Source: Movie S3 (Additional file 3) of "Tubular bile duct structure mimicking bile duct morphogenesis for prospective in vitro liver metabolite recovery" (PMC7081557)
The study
The authors co-culture three cell types, primary rat hepatoblasts (fetal liver progenitors), rat biliary epithelial cells and mitomycin-treated mouse embryonic fibroblasts, on a collagen-coated, oxygen-permeable PDMS surface. A gel is laid over the cells one day after hepatoblast seeding. They ask what kind of bile duct tissue can be grown this way.

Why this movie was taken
To follow one culture over days. The frames are greyscale transmitted light, with no fluorescent marker visible; single panel. Printed labels give day ranges, from "Day 3 - Day 5" to "Day 9 - Day 11"; the frame interval is not given. Blue scale bar 100 µm. The published caption describes three-dimensional images at days 5, 11 and 17, which does not fit these frames; the main text describes a recording of the triple co-culture up to day 11, which does. The gel is probably the 9:1 Matrigel-collagen I mix, but this is not stated for the movie.

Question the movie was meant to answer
How do the appearance and arrangement of the cells change over these days, if at all, and when?

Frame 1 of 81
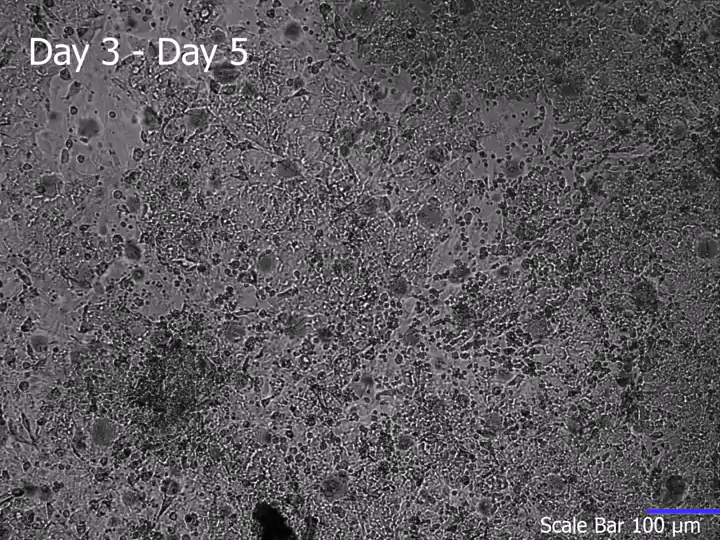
This culture puts together three partners of a developing bile duct. Hepatoblasts are fetal progenitors that can become hepatocytes or biliary cells. Biliary epithelial cells are already committed to lining ducts, and the mitomycin-treated fibroblasts cannot divide but can still supply matrix and signals. In the fetal liver, portal mesenchyme presents Notch ligands and TGF-β to nearby hepatoblasts, which turn biliary, polarise and enclose lumens. The gel overlay probably offers basement-membrane cues to the cells' upper side, while the permeable PDMS feeds oxygen from below to these oxygen-hungry cells. The movie asks whether the mixture sorts itself into tissue, and when.

At about day 3, some two days into the overlay, the cells form a crowded but disordered layer. Small, granular cells pack most of the roughly 1 mm field, with a denser aggregate at lower left. Between them lie smooth, thinly spread areas with some elongated cells, probably fibroblasts, though without markers no cell type can be assigned. Many rounded dark bodies sit singly or in loose clusters; they could be poorly spread hepatoblasts or dying cells. Blurred discs probably lie out of focus, above the layer. No duct, continuous cord or clear lumen is recognisable yet, so this is the starting point for any later organisation.

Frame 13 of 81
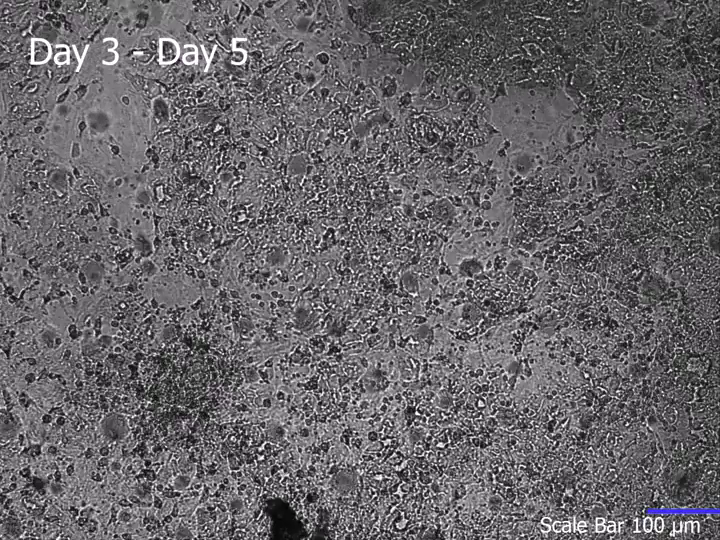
The layer is beginning to sort into cell-packed territories and smoother patches, while still lacking ducts. The change is gradual. Near the upper right, the smooth patch has lost many of the rounded bodies scattered over it and gained a sharper border with the granular cells. Farther down, a region crowded with rounded bodies has opened into smooth areas beside compact clusters. Cells are probably crawling together, strengthening cadherin contacts and pulling on their neighbours, but spreading or detachment of the rounded bodies could also clear these patches.

Elsewhere the fine granularity coarsens into short, bright curved outlines between cells. These may be tighter borders or small intercellular gaps, perhaps early canaliculi, though a slight focus change could add to this. The small bright spots come and go, so I would not call them lumens. The lower-left aggregate persists, and most blurred discs keep their mutual spacing as the layer rearranges, which suggests they are held in the gel.

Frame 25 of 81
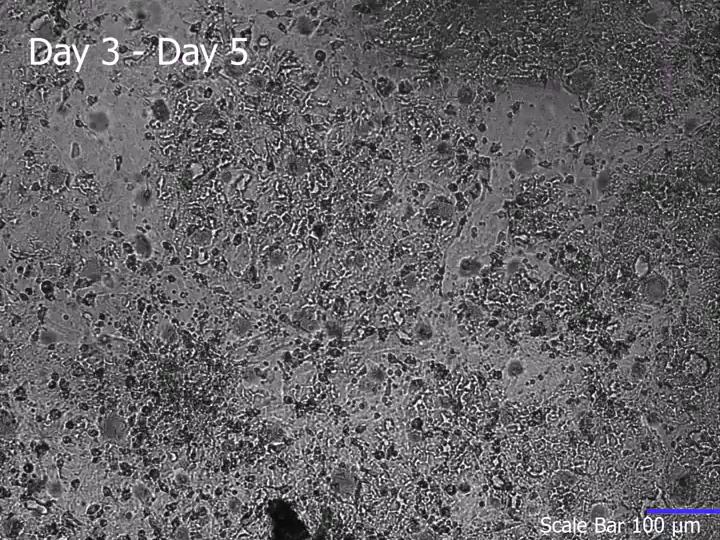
The culture keeps sorting slowly, with cell-packed islands drawing apart from smooth lanes, and the islands have now opened their first small pale spaces. Right of centre, the smooth patch and the lane below it are better defined, with a crisp edge along the neighbouring granular cells, which form a more compact island beside it. A lane with fine, roughly parallel streaks also crosses below the centre. The streaks could be stretched fibroblasts or tensed matrix, which would fit contractile cells pulling between islands, but traction cannot be seen directly.

Within the islands, cell outlines form a coarser mesh of short bright curves, probably from closer packing and stronger cadherin adhesion. Late in the interval a few smooth, sharply outlined spaces appear, roughly 15-30 µm long: one near the right edge, irregular ones left of and above centre, and a small one near the lower edge on the right. They could be early lumens or gaps pulled open between cells. The lower-left aggregate, which earlier seemed stable, is looser and less distinct, so its cells are probably spreading or dispersing. Many rounded bodies remain, so clearance is only local. No continuous duct is evident.

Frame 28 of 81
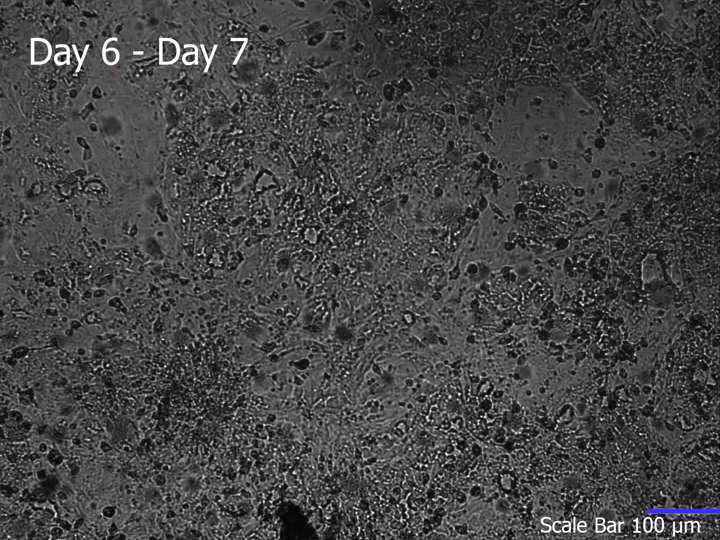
The cell layer is enlarging the small, pale, sharply outlined spaces that opened late in days 3-5, the first candidates for lumens. Several, roughly 20-45 µm across, now sit within or beside granular islands: left of and above centre, near the lower right, and at the right edge. At the right edge the space has widened from about 17 by 30 to 25 by 45 µm and is angular, while a small one near the lower edge on the right now has a dark, closed-looking rim. In other biliary cultures, cells that polarise pump ions into an enclosed apical space, and water follows and swells it. These could equally be gaps pulled open by contraction, since neither a sealed wall nor an apical surface can be confirmed.

The streaked lane below centre has broadened into a field of aligned, elongated texture, probably fibroblasts or spreading cells, while the upper-right smooth patch persists. The lower-left aggregate remains as loose as it was at the end of days 3-5. The label skips from day 5 to day 6, so these changes accumulated partly unseen and need not be abrupt; the dimmer illumination is not biological.

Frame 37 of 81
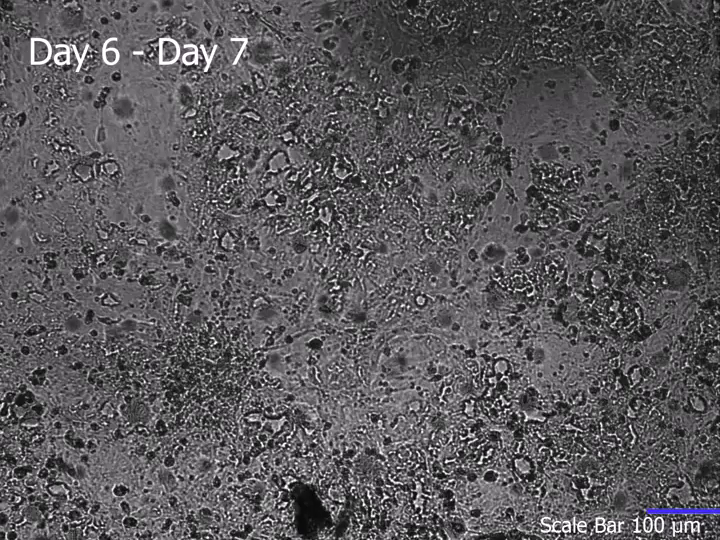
The cells are now keeping and enlarging many of their pale spaces, which favours lumens over passing gaps. Left of and above centre, several spaces that were already present persist and have widened or sharpened, with new ones among them. In the lower right, a narrow slit has become a round space within a dark-rimmed ring, and the ring-like space below it has held its place among its neighbours. Rounding fits fluid pressure pushing evenly on a sealed wall, probably from ion secretion with water following, though vacuoles inside cells could look alike. The large space near the right edge is no longer recognisable, so that one was probably an unstable gap or has collapsed.

In the granular islands, the dotted outlines have joined into longer, branching bright lines, possibly widening intercellular clefts or canaliculi. The lower-left aggregate stays finely granular and largely without spaces, so the response is patchy. The spaces remain separate; no continuous duct links them yet.

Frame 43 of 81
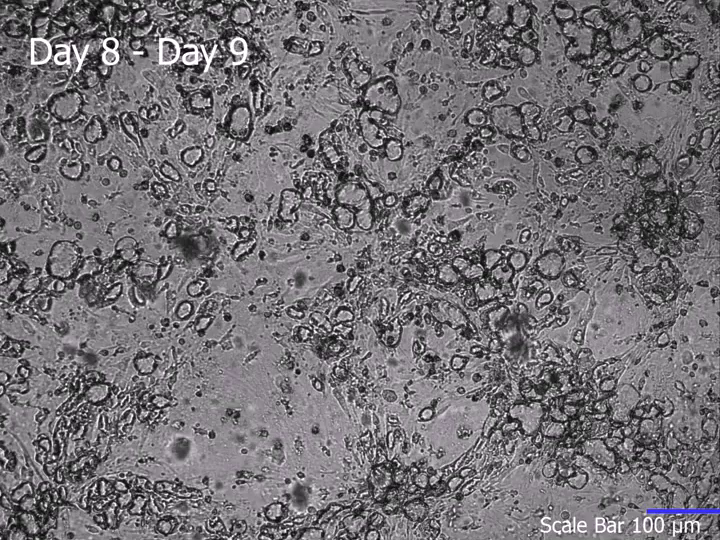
The culture now contains many cyst-like structures, the strongest sign yet of biliary-type epithelium enclosing lumens. Before the label jump, the space above and left of centre rounded up and one in the lower right widened, while a round space right of centre became irregular, so growth was uneven. By day 8-9, thick-walled rings about 20-60 µm across crowd into clusters, some sharing walls. Polarised cells probably secrete ions inward, with water swelling each lumen, while cadherin junctions hold the wall together. Fusion of neighbours is possible but not seen.

Broad smooth areas separate the clusters, crossed by elongated cells and fine strands converging on them, probably fibroblasts or tensed matrix pulling cells together. Known landmarks no longer match, so this may be another field, and the abruptness reflects the unseen gap. A focus change could also exaggerate the dark walls. Some profiles are elongated and some rings line up, yet no continuous duct is evident.

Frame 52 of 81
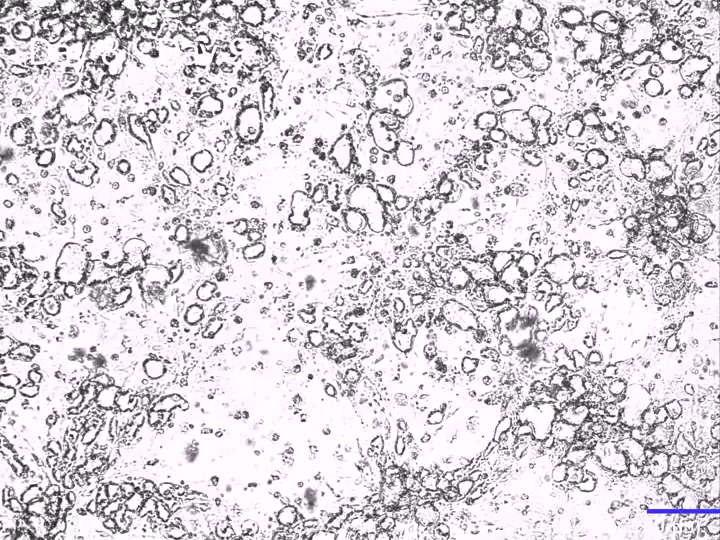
The epithelial cells are now maintaining and remodelling existing cysts rather than building a new pattern. Most rings can be matched one to one with the previous image of this day 8-9 segment, so their walls hold while individual shapes change. Some lumens have swollen: a pair beside the dense right-hand cluster is wider and clearer, and an elongated profile below the central-right cluster has opened into a broad oval. Continued ion secretion with water following would explain this, as would cells stretching into thinner walls.

Growth is still uneven, since a few small rings nearby have become angular or incomplete, perhaps by leaking or collapsing. In the three-lobed cyst near the centre, the pale waist between two lobes, which lacked a dark wall before as well, has widened so that they read as one elongated space, a first hint of fusion. However, the much brighter exposure could erase a thin partition, and it also hides the fibroblast-like strands, so their fading is not evidence of loss. The cysts remain clustered but largely separate, without a continuous duct.

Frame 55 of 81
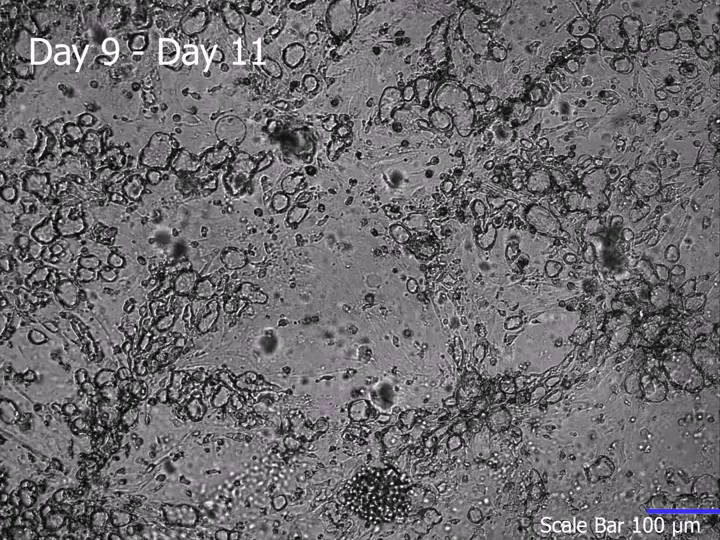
The cysts come through the day 8-9 to day 9-11 transition with their arrangement intact but their shapes clearly remodelled. The field has been shifted and slightly turned, but the same out-of-focus bodies and cysts reappear together, including the tilted oval cyst right of centre and the paired small rings. Their outlines match less well than between other successive images, so lumens and walls probably changed more during this break, although focus adds to it. The thin-walled sphere in the left half has widened from about 33 to 43 µm, as secretion into a sealed lumen would produce. In the three-lobed cyst, two lobes show no dark wall between them at normal exposure, while the third keeps its own wall; this favours a joined lumen, though overlap in depth remains possible.

Elongated cells and fine strands again span the smooth areas, confirming that they were not lost. They converge on the clusters and run beside a cord that links the lower-centre cluster to the one on the right. Small, stretched rings line up within this cord, so fibroblast tension or aligned matrix may be steering cysts into rows. The cord was already there, however, and its lumens still look separate. A dense aggregate of small refractile bodies, about 85 µm across, lies at the lower edge; that spot was out of view before, so its age is unknown.

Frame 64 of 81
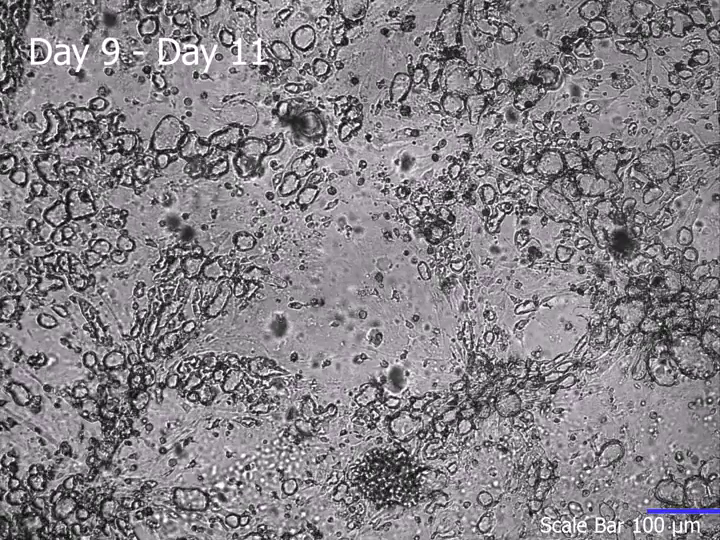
The cyst-lining epithelium is still remodelling within a stable arrangement, with some lumens swelling and others being drawn out. In the lower-centre cluster, a small cyst just above the refractile aggregate has widened by roughly half; continued secretion into a sealed lumen would explain this. The aggregate itself has grown from about 85 to 93 µm across. Dividing, swelling or newly arriving cells could all enlarge it, and nothing here identifies them.

Along the cord to the right-hand cluster, small cysts look narrower and lean along its axis. An isolated cyst above it has gone from a plump oval, nearly twice as long as wide, to a slim one three times as long as wide, in line with the strands at its end. Anisotropic pull from fibroblasts or tensed matrix could do this, and such stretching could favour tubes, but the partitions remain and no continuous duct is visible.

Other walls change too. The thin-walled sphere in the left half has spread from a near-circle into a broader, flatter outline about 52 by 36 µm with a fainter wall, so it has deformed rather than vanished. In the three-lobed cyst a border is again visible between the two lobes that looked joined, which leaves fusion unproven and overlap in depth possible.

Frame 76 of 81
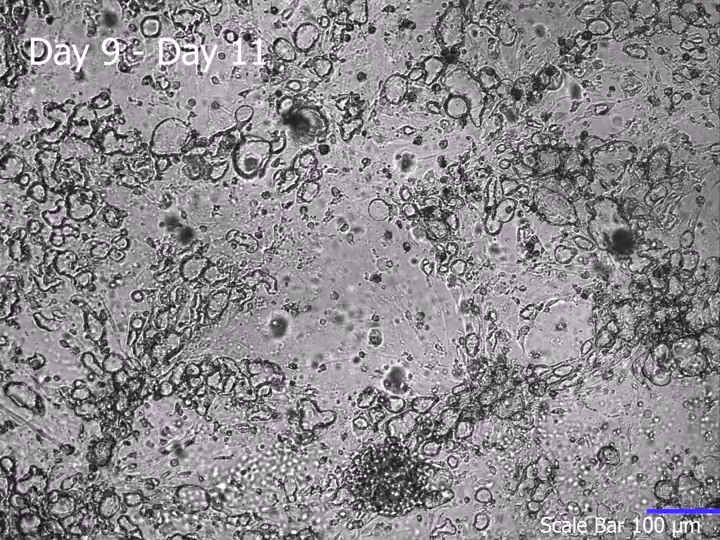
The cyst epithelium is turning over: some lumens swell or join while neighbours shrink, so the clusters stay put but their members change. In the upper left, a thick-walled oval has become a wide, nearly round sac with a thinner outline, and beside it a ring enclosing a dark body has widened from about 38 to 50 µm and lost its inner partition. Left of the right-hand cysts, a narrow lobed profile has taken in the small ring next to it: the wall between them opened midway, and the ring's dark body now lies inside the enlarged upper lobe. This is the clearest sign of lumen joining so far. In the three-lobed cyst, two lobes were sharply divided early in the interval and now form one long, curved sac crossed only by a thin line. Secretion stretching the walls, with junctions remodelling where cysts touch, probably drives both.

Loss runs alongside. The thin-walled sphere on the left shrinks stepwise from about 52 to 25 µm wide, drawing back onto the cyst below, while another thin sphere inflates above centre. In the upper-right cluster, a broad lumen shrinks and its right-hand neighbour narrows, and an isolated cyst near the lower right contracts midway and stays small. Leakage, cell death or compression could do this. The slim cyst above the cord became plump again at once, so that stretch was transient. The refractile aggregate has grown to about 108 µm and crowds its neighbours. The cord persists without a continuous lumen.

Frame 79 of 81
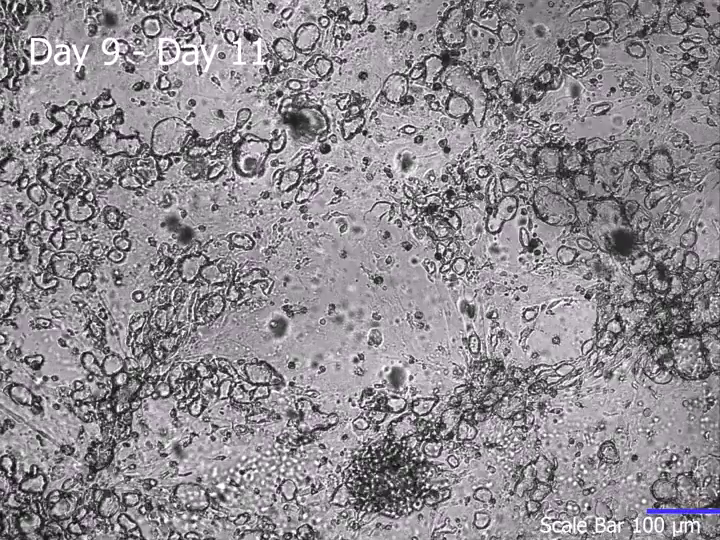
The cyst epithelium keeps turning over, with lumens swelling and failing side by side and no net progress toward a continuous duct. In the upper-right cluster, a pale compartment has opened between the broad upper lumen and the sac beside the dark body, and a narrow profile at the cluster's right has rounded out; continued secretion probably inflates both. In the lower-right cluster two stacked lumens now read as one larger space while the left neighbour looks crumpled, possibly squeezed by it. This space was single, then divided, earlier in the segment, so the partition may be moving in and out of focus rather than breaking.

The two-lobed sac left of the right-hand cysts keeps its joined lobes and enclosed body, perhaps a shed cell, and its waist is wider. In the three-lobed cyst the last thin line has gone from the long sac, which is now about 85 µm long and curved, the most tube-like profile here, though both ends look closed.

Elsewhere, the thin sphere that had inflated above centre has opened into broken arcs, which fits rupture, and the older one on the left has shrunk to a bud about 17 µm wide. A lobed cyst left of the refractile aggregate has lost its clear outline. The aggregate is now about 112 µm across. The strand-lined cord persists, its lumens still separate.

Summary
The culture appears to combine epithelial cells that can enclose fluid-filled spaces, fibroblasts that may supply tension and matrix, and a gel that probably gives polarity cues from above. No marker identifies the cell types. During days 3-5 the crowded, granular layer slowly sorts into compact islands and smooth lanes, probably through adhesion and crawling, while a dense aggregate at lower left loosens. The first small pale spaces open late in this period and enlarge by days 6-7. Some persist, widen and round up while others disappear, as expected if only some become sealed and inflated by secretion.

By the start of the day 8-9 segment, thick-walled, cyst-like rings crowd into clusters, separated by smooth areas with elongated cells and strands. From then to day 11 the clusters largely stay in place while their members change: some lumens swell or appear to join, and others shrink, crumple or burst open. Meanwhile an unidentified aggregate of small refractile bodies grows steadily from about 85 to 112 µm. Some rings line up along a strand-lined cord, but their lumens look separate and no continuous duct is visible.

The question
The movie answers this partly. It shows clearly that the cells change from a disordered layer (frame 1) to islands with small spaces (from about frame 22, enlarging in frames 28-40, days 6-7), then to many clustered cysts (frame 43, days 8-9), which remodel without an overall change of pattern until day 11 (frames 55-79). An automatic count of closed outlines gives about 20 or fewer up to frame 28, about 40 in frames 37-40, and a steady 85-103 from frame 43. The timing of the largest change is uncertain, because it falls in the unrecorded gap between days 7 and 8 and the field probably changed there. The movie holds only 21 separate images, so events between them are unseen. Without markers or depth it cannot prove biliary identity, polarity or sealed lumens, nor exclude ducts hidden in depth. The companion three-dimensional movie shows a fine labelled mesh at day 5 and closed rings around hollow spaces at days 11 and 17, which supports real lumens; its caption calls the tissue tubular, which these frames do not show.

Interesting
First, neighbouring cysts have opposite fates. One thin-walled sphere widens from about 33 to 52 µm (frames 52-64), then shrinks stepwise to about 17 µm (frame 79), and another inflates and then opens into arcs between frames 76 and 79. This could mean that secretion and junction tightness vary between cysts and over time, or that swelling cysts squeeze others. I am fairly sure of the uneven changes, less of the cause. Confocal stacks with a luminal dextran leak assay, plus forskolin, would test it; a CFTR inhibitor alone may not, since gallbladder organoids lacking apical CFTR still swell (PMC9171199).

Second, some lumens seem to join. A lobed sac takes in a neighbouring small ring with its dark body (frames 67-73), and two lobes of a three-lobed cyst end as one curved sac about 85 µm long (frame 79). Lumen fusion is known in other epithelial cysts and organoids (PMC12238380). Confidence is moderate for the first and low for the second, because its partition vanishes, returns and vanishes again (frames 55-79), which overlap in depth or focus could produce. Live imaging of membrane and ZO-1 reporters in depth, with a death dye for the enclosed body, would distinguish these.

Third, small cysts lie stretched along the strand-lined cord, so tension or aligned matrix may guide tube formation. The alignment is moderately secure, causation weak: an isolated cyst beside the cord stretched strongly at frame 64 and was plump again by frame 67. Laser cutting of strands, blebbistatin or fibroblast omission, with collagen imaging, would test it.

